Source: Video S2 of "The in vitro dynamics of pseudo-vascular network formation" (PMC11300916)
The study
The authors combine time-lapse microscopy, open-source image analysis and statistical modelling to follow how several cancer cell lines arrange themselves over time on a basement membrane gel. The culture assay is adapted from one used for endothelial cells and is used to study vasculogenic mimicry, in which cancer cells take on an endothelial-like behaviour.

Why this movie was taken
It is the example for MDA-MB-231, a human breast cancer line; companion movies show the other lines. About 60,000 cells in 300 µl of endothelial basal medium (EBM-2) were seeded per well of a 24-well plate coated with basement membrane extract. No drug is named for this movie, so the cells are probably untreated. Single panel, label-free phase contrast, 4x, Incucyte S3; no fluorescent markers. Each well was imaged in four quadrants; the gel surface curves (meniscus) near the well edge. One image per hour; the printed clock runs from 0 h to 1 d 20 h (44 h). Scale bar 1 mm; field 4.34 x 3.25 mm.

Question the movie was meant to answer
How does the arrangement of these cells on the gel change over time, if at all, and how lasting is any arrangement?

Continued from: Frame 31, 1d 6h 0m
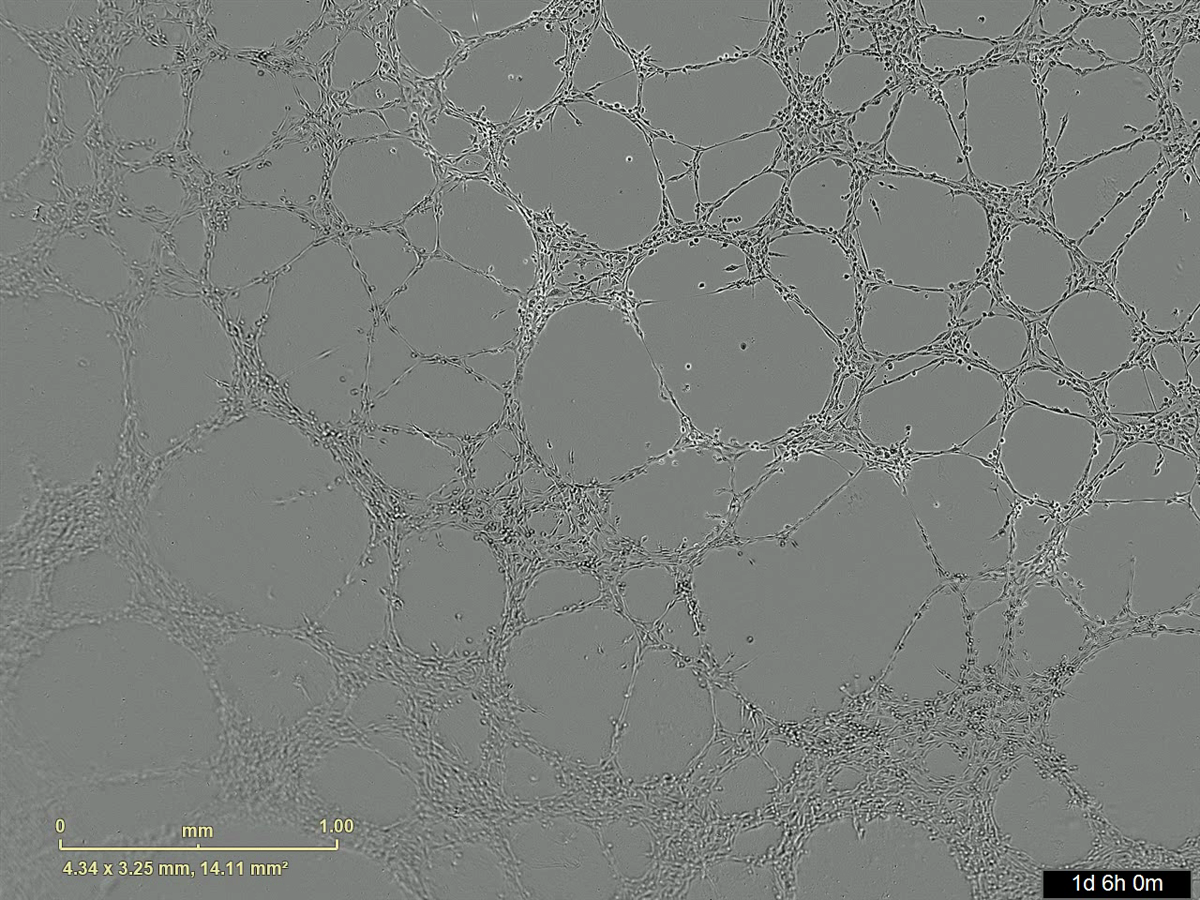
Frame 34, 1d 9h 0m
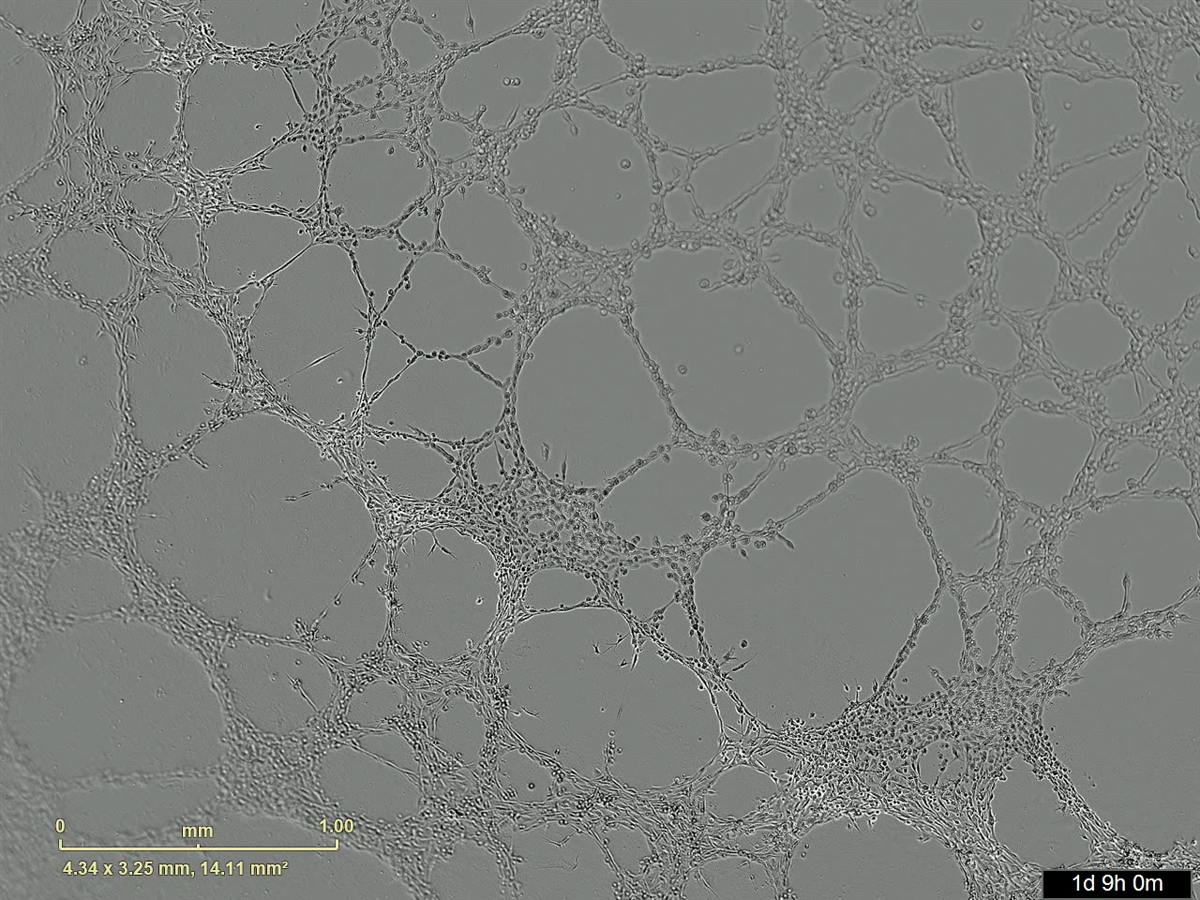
The cells keep the main framework but have lost another thin link, this time closer to the gel edge. Below the dense central patch, a slender strand about 0.4 mm long still divided two openings at 30 h. It seems to have parted by 31 h, and at 33 h, with that area well focused, stubs remain on the upper and lower cords and a single thin spindle lies between them, joined to neither, in a merged opening roughly 0.7 mm across. Its cells probably lost contact and drew back or crawled into the cords. This is direct evidence of mesh merging near the edge.

Across the upper central mesh, a fine process still reached from the left stub at 31 h but is gone at 32 h, and the outgrowth from the right cord is shortening, so the break is now complete. The cell that came off this mesh's left border at 29 h stretched back to touch it at 31 h and has rejoined it.

The stretched cell farther left is still a long spindle, but its attachment toward the right-hand strand cannot be traced. The nearby file of cells now lies closer to its cord, fitting cells being drawn or crawling back. Beading at centre and right is optical.

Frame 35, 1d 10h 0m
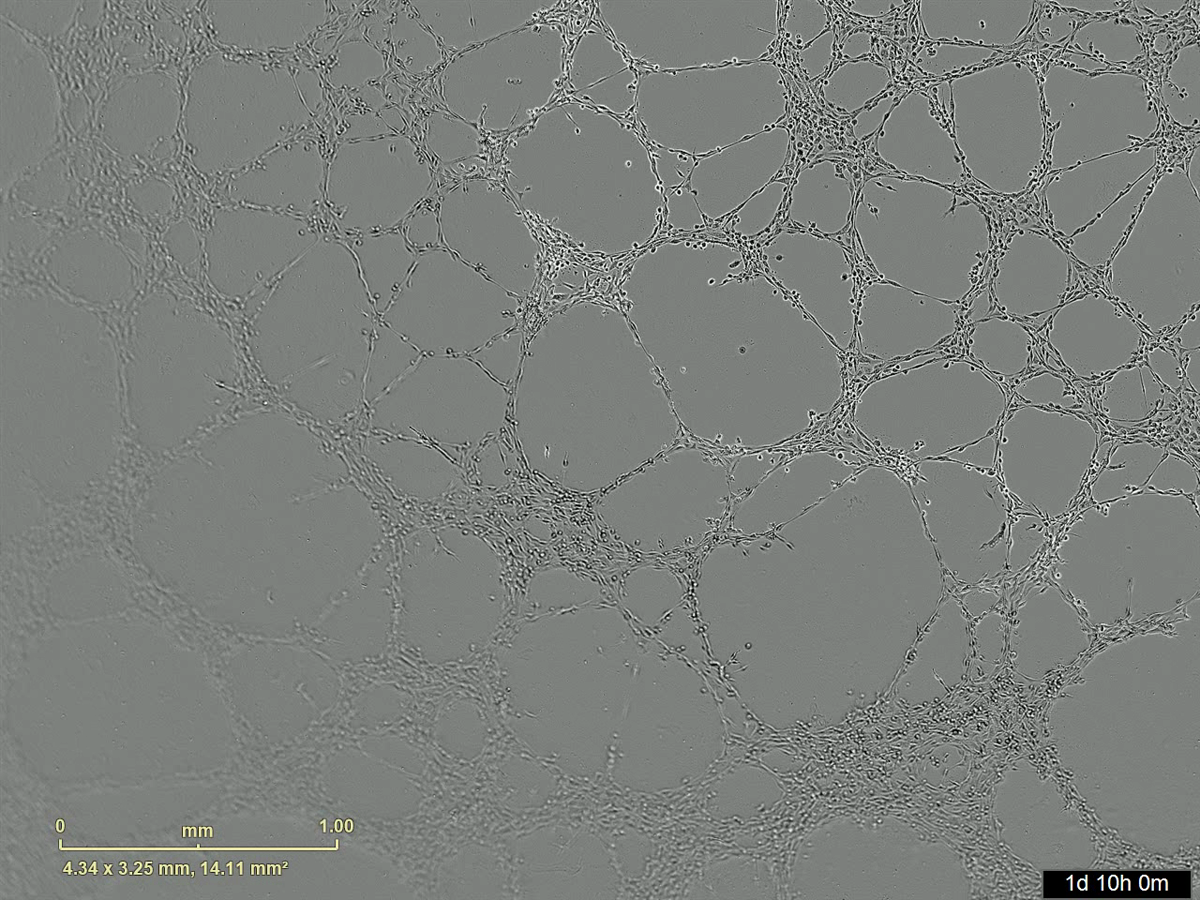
The cells keep the network intact through this hour. Sharper focus over the right half shows them still spread and polarised, as slender spindles joined end to end in thin cords and packed side by side at nodes. Their beading at 33 h was therefore optical. In other work, an endothelial network on basement membrane gel had partly dwindled within hours (PMC13256714), so these cells at 34 h are holding adhesion and traction comparatively long.

The long strand on the right of the large opening above the dense lower band still joins its nodes, though it is only one or two cells wide in places. In the mesh right of the central one, the crossing strand is continuous, as it was at 32 h; blur at 33 h hid its far end. The central mesh shows no rebuilt upper bridge. As the right-hand arm of that bridge shortens, the round straggler beside its tip has shifted about 0.05 mm with it since 28 h, which could mean that they touch or that both ride on the relaxing gel. Two other isolated cells there hardly move.

Between the stubs below the dense central patch, one or two blurred slender bodies lie along the old path with clear gaps around them. They are probably cells stranded when the strand parted, not a restored link.

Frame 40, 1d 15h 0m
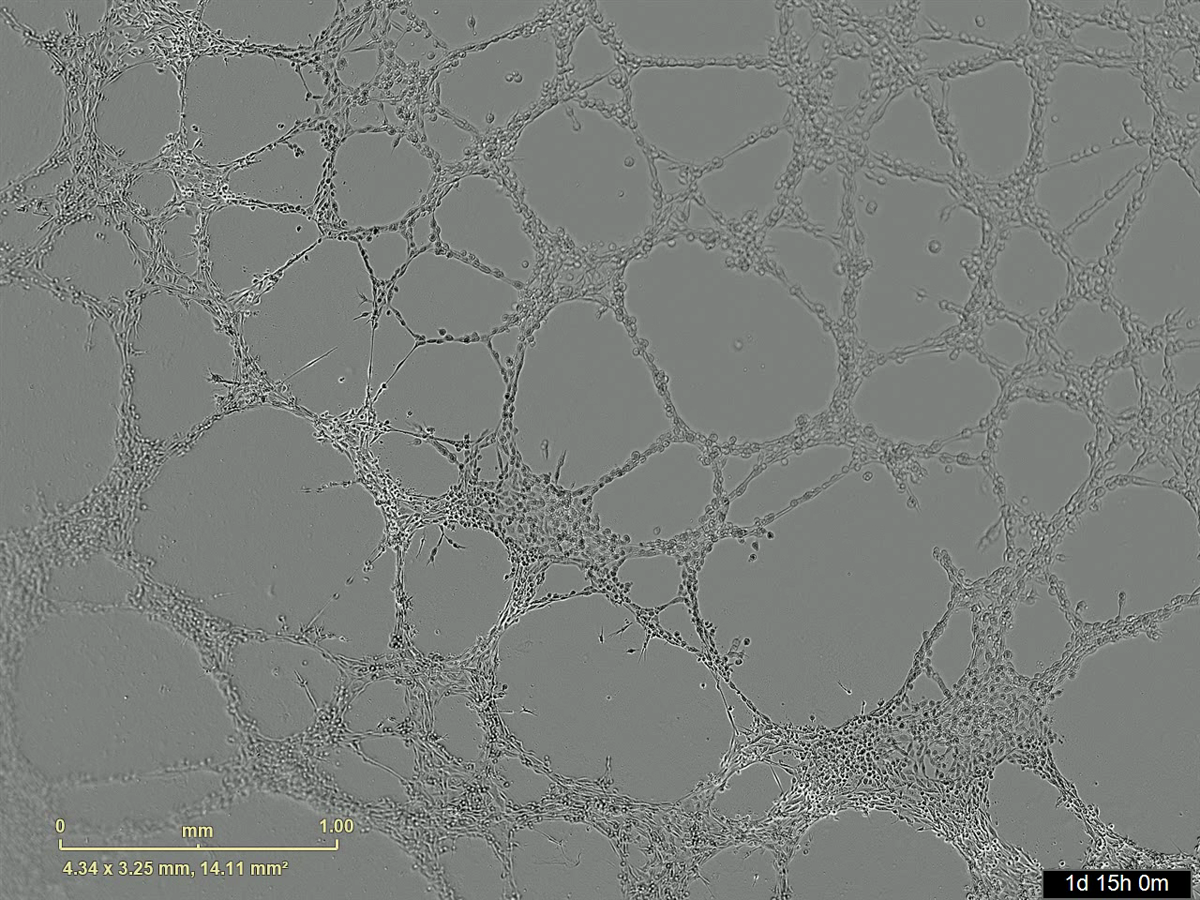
The cells are shedding thin links faster than they visibly replace them, though the thick cords and main nodes still hold at 39 h. The strand on the right of the large opening above the dense lower band, still continuous at 38 h, has parted, leaving blunt, multicellular stubs above and below and merging that opening with its right-hand neighbour. The link across the mesh right of the central one is also lost: it was whole at 35 h, and by 37 h, in good focus, only a tapering outgrowth from the right cord remained. Cells probably lose contact and then shorten or crawl into cords, coarsening the meshes.

Now in good focus, the roughly 0.8 mm opening below the dense central patch contains only short stubs, the stranded spindle between them having gone. The stretched cell to the left persists as a spindle but no longer reaches the right-hand strand.

In the central mesh, the network has also taken up loose cells: by 37 h one round straggler sits at the tip of the shrinking right-hand arm and another at the left border, leaving a single isolated body in the middle. The mesh's slender left border survives, so failure is selective. Right-sided beading is optical, not evidence of collapse.

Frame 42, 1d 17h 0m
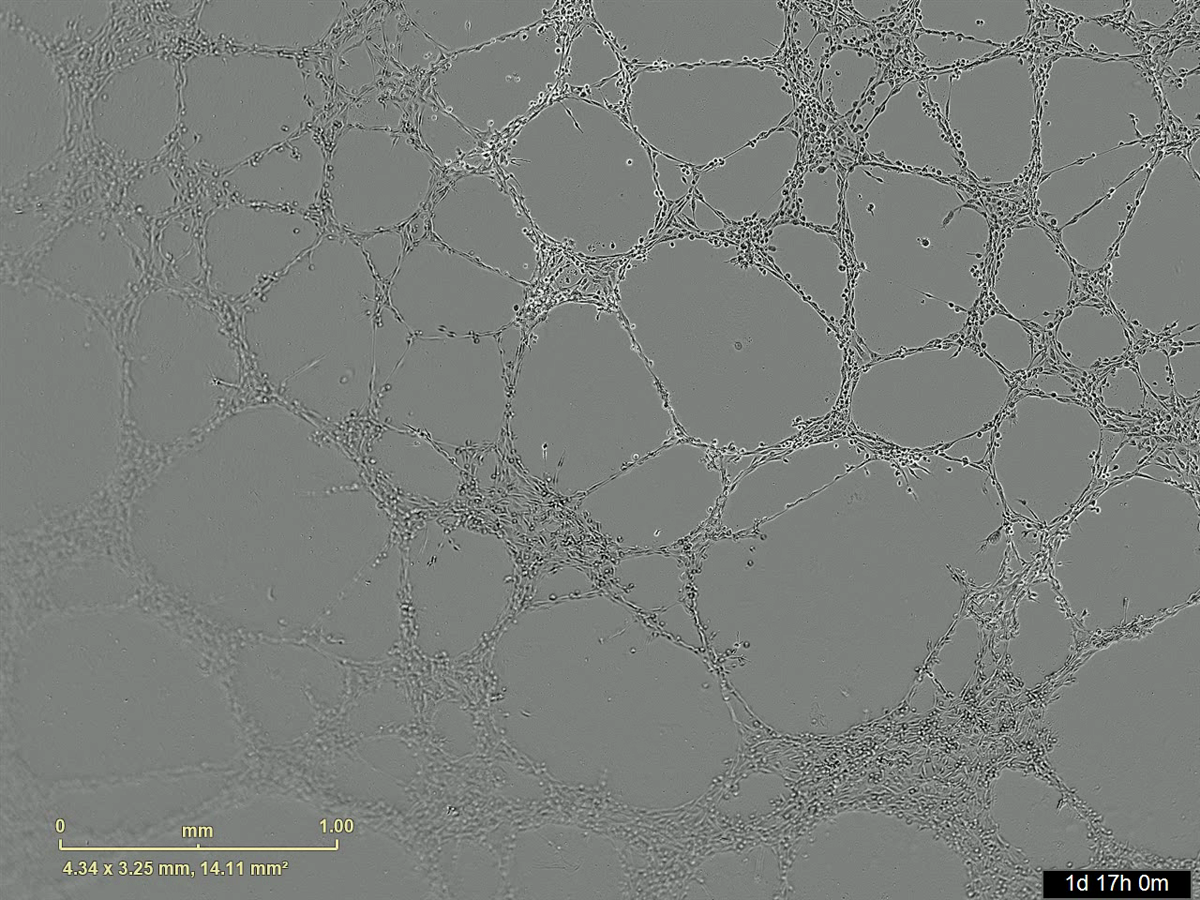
The cells keep the framework through these two hours, and I see no further link that clearly fails or forms. The losses I described at 39 h hold up. With the right half now in focus, the mesh right of the central one has no crossing strand, only short outgrowths from its borders and a few isolated round cells. The parted strand above the dense lower band has not rejoined either: its stubs end in small fans of pointed spindles, which could be probing but have not reached a partner.

Other slender links still hold, including the central mesh's left border and the nearly single-file strand bounding the top of that large opening. Failure therefore remains selective, probably depending on local load and contacts.

Cells at right and in the dense central patch resolve as spindles, so the network at 41 h still consists of spread, polarised cells. Blur hides the fine links to the left.

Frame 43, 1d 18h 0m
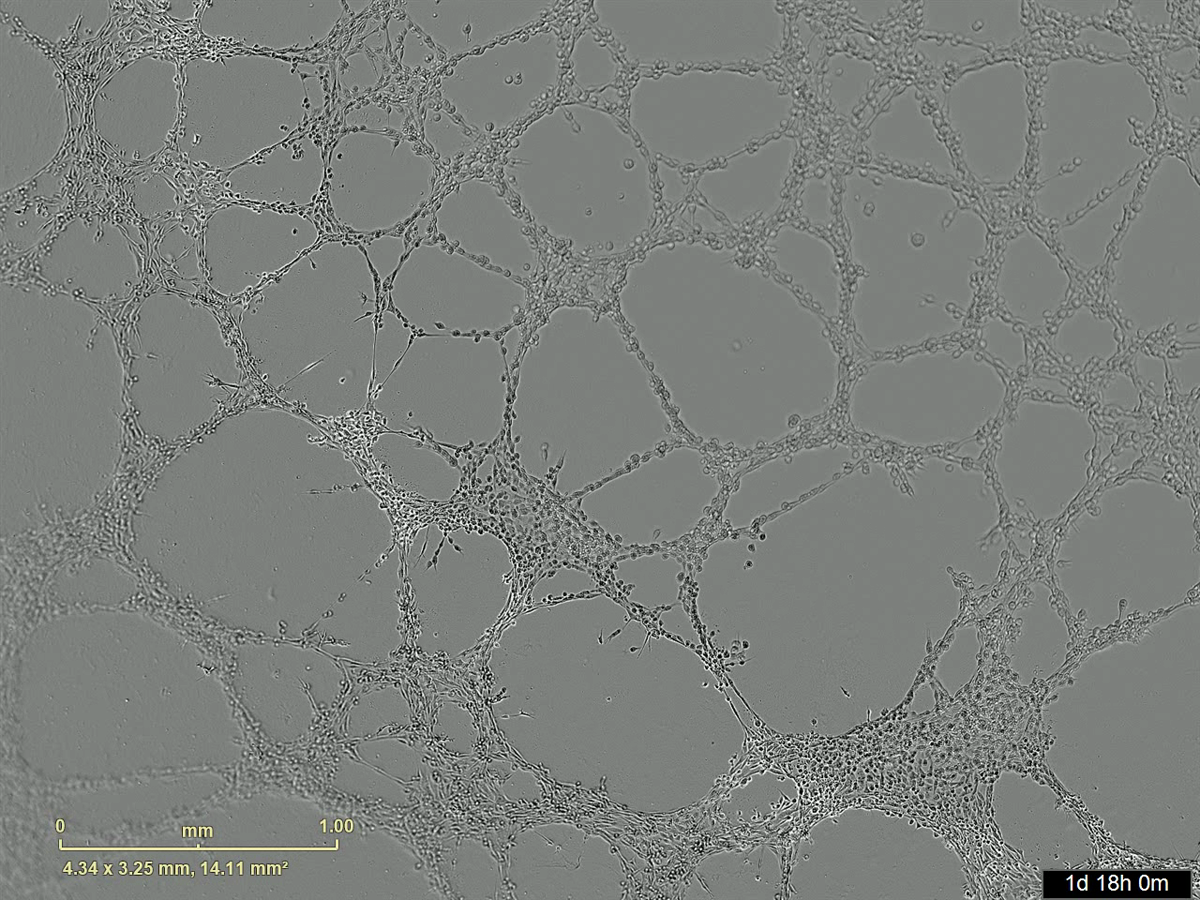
The cells keep the same framework at 42 h, and no link clearly breaks or forms. Focus has moved toward the gel edge, so the slender links on the left that blur hid at 41 h can now be judged. From the junction above and left of the dense central patch, two fine strands, each only one or two drawn-out cells wide, run down to converge at the same node. Both were faintly traceable an hour earlier, so these cells have held their adhesions at full stretch.

The single stretched cell farther left remains a long spindle anchored at the lower-left cord, with its other end free in the mesh. This supports the earlier loss of its right-hand contact and suggests a cell can stay polarised without a partner, probably held by its grip on the gel. The nearby file of cells now reaches the dense cord, so the anchorage I called weak at 29 h is secure now.

The beaded cells at right and in the dense bands are again optical, not evidence of rounding.

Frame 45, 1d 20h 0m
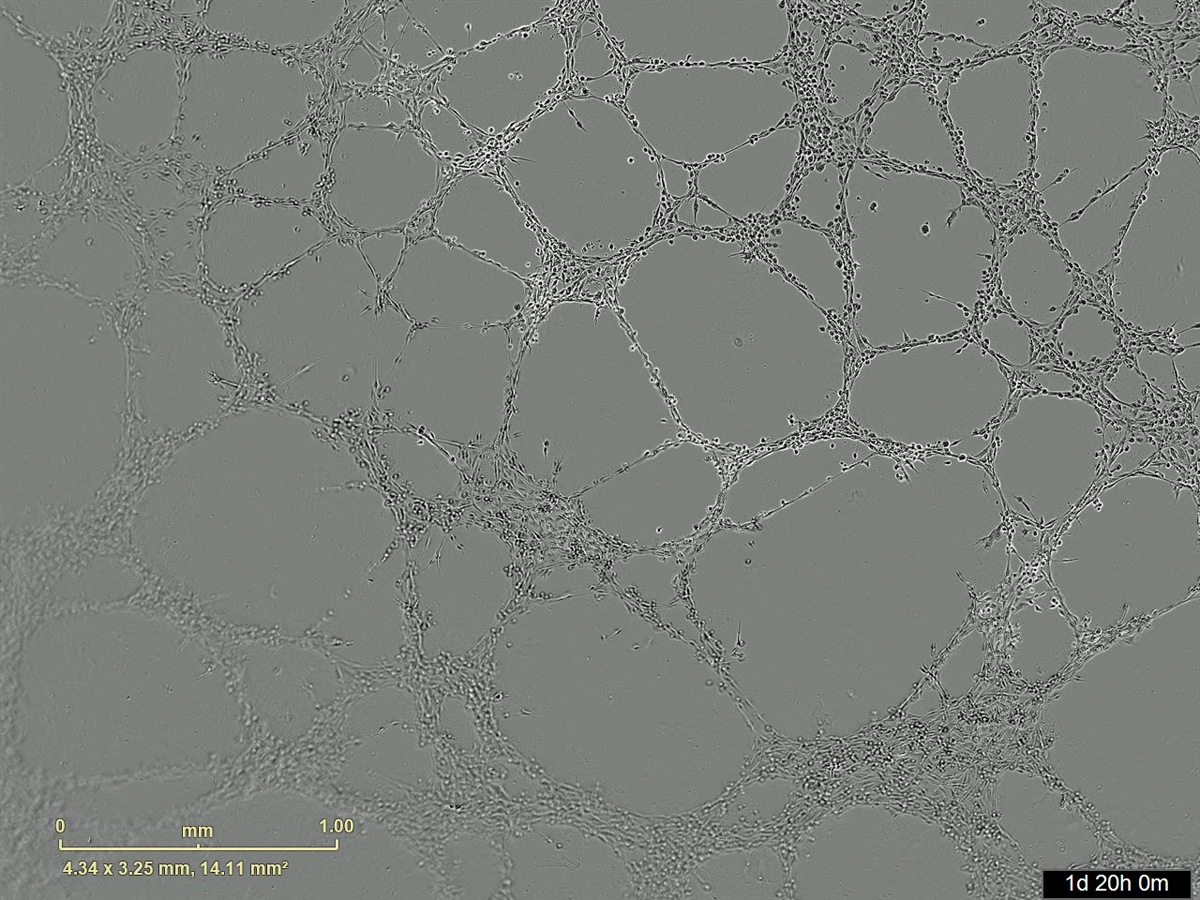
The cells end the recording at 44 h with the network still standing, having lost one more slender link. Of the two fine strands left of the dense central patch, both at full stretch at 42 h, the left one has snapped by 43 h: a stub remains at the upper junction, and a cell at the lower node points a free process toward it across about 0.1 mm. Its partner still holds, as does a chain just to the right, now drawn out until a single spindle cell bridges about 0.2 mm by hair-thin processes. Cells probably lose end-to-end contact once stretched this far, so that chain may be next.

The sharply focused right half shows slender spindles again, so its beading was optical. The central mesh's slender left border persists, while the parted strand above the dense lower band has not rejoined.

Across the movie, cells built the network within 3 h and cleared its meshes by about 6-9 h. Thin links were being exchanged by 11 h, and from about 16 h losses outran repairs. Thick cords and nodes outlast single-file links, probably because many contacts share the load. The network therefore coarsens without general collapse by 44 h.

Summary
MDA-MB-231 cells on the gel turn from scattered individuals into a network by spreading, elongating, crawling and joining neighbours. In endothelial cells, actomyosin pull on the matrix accompanies such assembly on Matrigel and is needed for it on synthetic fibres (PMC6327038); neither force nor strain is measured here. At 0 h many cells were round and some already spindle-shaped. By 3 h they had formed cords around meshes, too fast for division to explain. Where cells lay densest at 0 h, the cords and nodes of 3 h were densest too, so uneven settling templated the pattern. By 6-9 h most loose cells had left the meshes.

The main cords and nodes then lasted, while thin links came and went. The first clear exchange came at 11-13 h, one link lost and one gained. From 16 h losses mounted: two strands above the dense lower band parted at 19 and 22 h, a bridge across the central mesh formed at 23 h and failed by 28 h, and further strands failed at 30, 31, 37, 39 and 43 h. Meshes merged, some reaching about 1 mm. Three of four round stragglers in the central mesh, and probably the fourth, ended at its borders or on outgrowths. At 44 h the coarser network still stood, built of spread, polarised cells wherever focus allowed a judgement.

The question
The arrangement changes strongly: assembly (0-3 h), clearing (to about 9 h), slow link exchange with little net change (to about 15 h), then coarsening (16-44 h). These phases grade into one another. The pattern lasts through the recording, but its parts differ: thick cords and nodes endure, whereas many single-file links do not.

For this field the movie answers clearly that a network forms and persists; 0, 3, 9, 16 and 44 h show it, with 22, 30, 33, 39 and 43 h documenting coarsening. It answers only partly how lasting the pattern is, because recording stops before any collapse, shifting focus hides fine links, and one field gives no variation between wells. It cannot show lumens or endothelial-like function. In the companion movies, 4T1 cells form cords by 4 h but have gathered into separate clumps by 15 h, and U87MG cells build a sparser network of star-shaped clusters that is thinner by 44 h; so among these three examples the MDA-MB-231 network lasts best, though one well each cannot prove it.

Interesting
1. Thin links fail selectively, while multicellular cords survive. Two links thinned to a hair-like process before parting, which suggests stretching to failure. Shared load across many contacts could explain the difference, but cells crawling into cords would look similar. I am confident of the pattern, not the cause. Laser-cutting strands and measuring recoil, with bead-tracked gel strain and mild myosin inhibition, would separate tension from migration.

2. One spindle cell apparently spanned about 0.3 mm for at least five hours, then stayed elongated after losing one partner. Matrix adhesion may maintain its polarity. I am moderately sure, since blur hides processes and a second cell could be overlooked. Sparse membrane labelling with integrin blockade, imaged at higher magnification, would test this.

3. Round stragglers that sat still for hours were later taken up, one when an outgrowth's tip reached it at 17 h and another near a left-hand cord at about 25 h. Either anchored cells touch and capture them, or the gel carries them as cords pull. I am sure of the movements, unsure of the mechanism. Beads in the gel beside labelled single cells, with a live-dead dye, would tell passive transport from active joining.

